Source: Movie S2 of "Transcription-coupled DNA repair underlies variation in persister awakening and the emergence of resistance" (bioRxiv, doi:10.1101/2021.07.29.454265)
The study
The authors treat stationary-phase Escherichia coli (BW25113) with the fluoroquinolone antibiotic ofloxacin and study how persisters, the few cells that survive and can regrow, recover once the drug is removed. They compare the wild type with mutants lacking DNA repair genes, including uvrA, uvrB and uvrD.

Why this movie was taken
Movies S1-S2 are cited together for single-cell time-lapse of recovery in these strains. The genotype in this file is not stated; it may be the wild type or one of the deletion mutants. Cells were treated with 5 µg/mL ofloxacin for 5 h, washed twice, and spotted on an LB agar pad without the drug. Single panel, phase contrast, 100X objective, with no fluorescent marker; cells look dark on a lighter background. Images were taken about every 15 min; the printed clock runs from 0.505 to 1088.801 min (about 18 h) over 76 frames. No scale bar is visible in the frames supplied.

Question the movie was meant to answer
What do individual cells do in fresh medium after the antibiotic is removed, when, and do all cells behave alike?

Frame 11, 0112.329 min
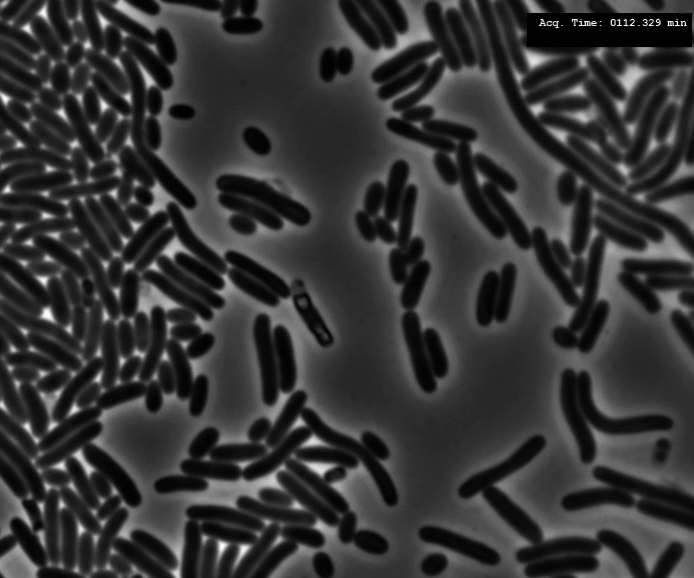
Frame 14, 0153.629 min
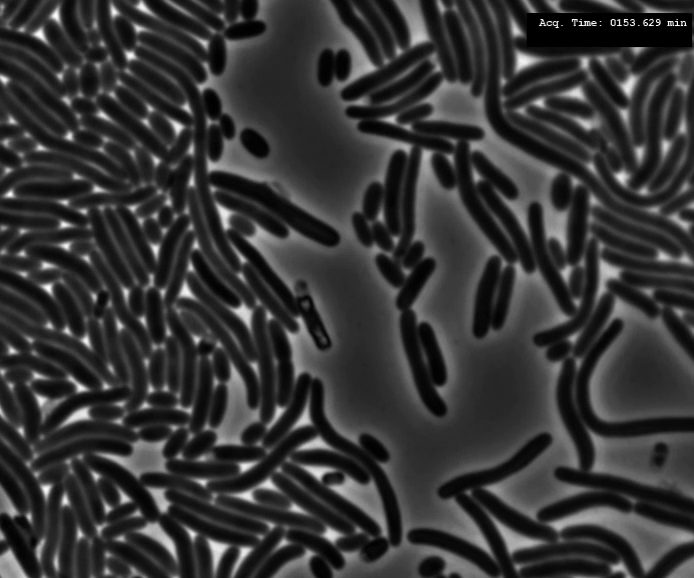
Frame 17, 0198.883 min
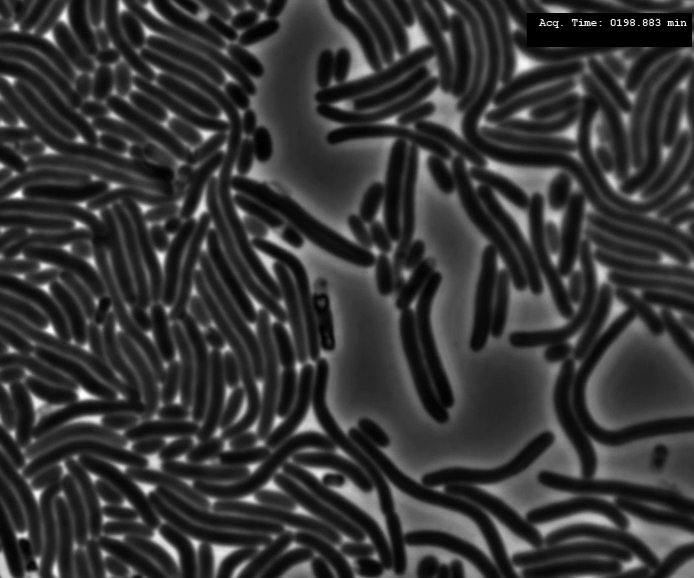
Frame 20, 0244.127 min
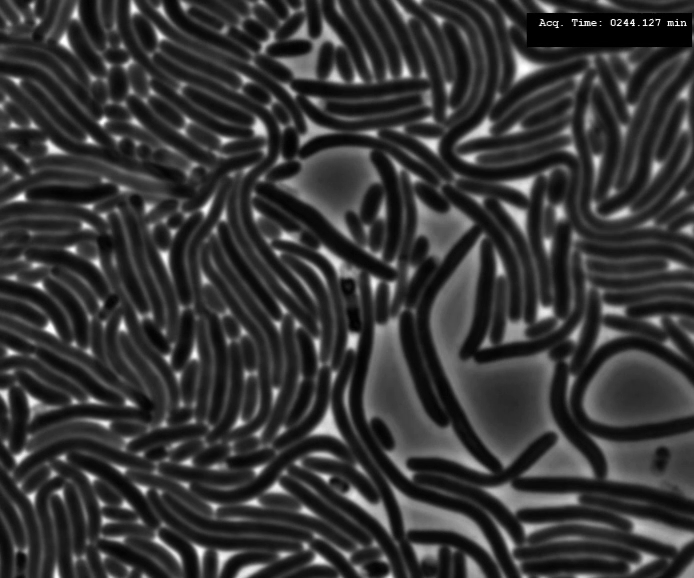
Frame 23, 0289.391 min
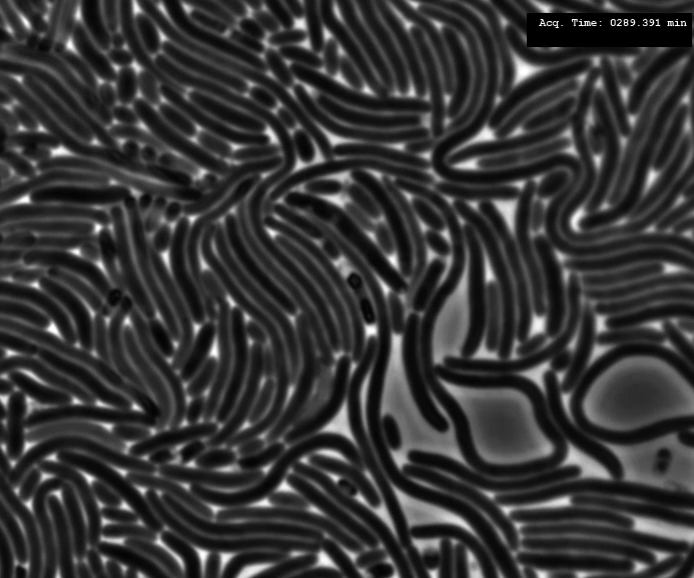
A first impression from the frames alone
Mode of growth separates the survivor before any division: sustained exponential elongation against early growth that stalls. Seen: the later survivor lengthens little by 112 min, then about tenfold between 154 and 304 min, doubling roughly every 45 min. Its partner and most filaments start sooner and then flatten. Established: in bacteria whose DNA stops replicating, growth falls away from exponential as the genome is diluted. Inference: constant fractional growth may report that this cell already had replicating chromosomes, so repair would be done or under way long before the first septum at about 319 min. If so, elongation kinetics would predict survival one to two hours before division, which filamentation alone does not.

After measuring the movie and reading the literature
Survivor grew late but fast; neighbours stalled
After the antibiotic was removed, one surviving bacterium grew slowly for about two hours and then lengthened tenfold at a steady fast rate before dividing, while its touching neighbour started earlier and stopped, but across four movies only two of four colony founders grew this way and three of eleven undivided cells also showed fast or long growth, so the pattern does not reliably tell who will live.

First, what failed. As a rule for telling survivors from others, sustained exponential elongation did not hold. It came before division in 2 of 4 founders in four movies, and 3 of 11 undivided cells also grew fast or long. No marker shows DNA, and strains differ between movies, so neither the cause nor a same-strain prediction could be tested.

What was seen is still clear. When ofloxacin is washed away, almost every E. coli cell here lengthens without dividing. The founder in the middle grew from 40 to 52 px in 112 min, then from 68 to 716 px between 154 and 304 min, doubling about every 44 min. A line fits far worse, and a saturating curve needs a ceiling never approached. Separation is visible at 319.6 min. Its touching partner started sooner, reached 111 px at 154 min and then stayed at 117-125 px, with open agar at one pole, so lack of food or room explains this poorly. All 6 undivided filaments followed past 250 min, the partner included, peaked early and then slowed. A seventh was slowing when last followed. The eighth, C, grew as fast as the founder from 68 to 112 min before leaving the field.

Movie S4 holds one repeat: a founder growing slowly for over five hours, then doubling about every 50 min and dividing near 525 min. It also holds the strongest exception, a neighbour that lengthened 21-fold without plateau and lysed. In Movie S3 a filament undivided through frame 68 lengthened 9-fold; the founder managed 4-fold. In Movie S1 the founder divided after modest elongation. Most stalled cells also sped up before slowing, so acceleration alone means little.

The preprint reports slower early elongation of persisters and strong elongation before division; Fig. 2 and 4, which I viewed, plot lags and division times, not later growth. I could not open the curves in Fig. S2. Nearest known: with the same dose and duration, all 25 non-persisters measured eventually stopped growing, yet no growth or elongation feature consistently separated them from five persisters (PMC6414640). Filaments held at one chromosome slow in this way without drug (PMC11666246), so a stalled genome is a plausible but unshown cause.

My judgement: the contrast is confirmed for this pair, the DNA reading is untested, and prediction is not supported in general. What is new is a fitted example. The open question is whether a late rise in growth rate marks founders within one strain, scored blind.

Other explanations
1. Crowding or nutrient depletion stalls neighbours. Against: P stalls beside S, which keeps growing there; N stalls at about 170 px in sparse Movie S4. For: much of the main field is packed by 200 min. About 10% as the main cause.
2. Timing only: S woke later and a fast phase carries no fate information. For: C and U grew fast without division, and most stalled cells also rose before falling. Against: S divided and made progeny without stalling. About 35%.
3. Metabolic or membrane failure, not genome dilution, stops growth. For: N turns granular and U lyses. Cannot be separated from DNA limitation here. About 35% for many stalls.
4. Tracing error. Against: overlays follow the cells, and P, traced the same way, is flat. Below 3% for the S-P contrast; M1's traces are noisy by about 10 px.
5. Width growth hidden by a length measure: not tested; my width measure failed between touching cells.
Rivals 1-3 and the DNA reading can act together, so these do not sum to 100%.

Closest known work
Nearest, opened: PMC6414640 (Barrett 2019). Same: stationary-phase E. coli, 5 µg/mL ofloxacin for 5 h, time-lapse recovery; 5 persisters and 25 non-persisters quantified; all 25 eventually stopped growing; persisters filamented extensively; 'no consistent distinguishing feature' in growth/elongation or P_recA level. Differs: strain MG1655; no exponential-versus-saturating fit in the passages I read. What is left as new is small: the fitted 44 min exponential phase of one survivor beside a stalled touching partner, and named counterexamples.
PMC11666246 (eLife 2024, opened): one-chromosome filaments grow sub-exponentially, multi-chromosome ones do not. Possible mechanism; no drug or survival.
PMC12787295 (2026 review, opened): failed persisters that elongate but never divide; damaged ones that filament then divide. No kinetic test in the passages read.
PMC11077951 (opening only): two-chromosome stationary cells more often yield fluoroquinolone persisters.
PMC9233674 (opening only): infection filaments, some growing very rapidly before division while others do not survive.

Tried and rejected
Width measurement for S and P: contaminated by touching cells, discarded. Linear growth for S: rejected by AICc. X1 first taken for a survivor; frames 52-68 show the dividing cells beside it are X2 progeny. Long filament at upper right of the main movie: already long at frame 1 and leaves the field, not measured. M2 in S1 divides weakly with few progeny, so not counted as a founder; counting it weakens the claim. Earlier wording that three founders support a rate switch was narrowed because stalled cells also rise first. Movie S1 undivided cells were not traced.

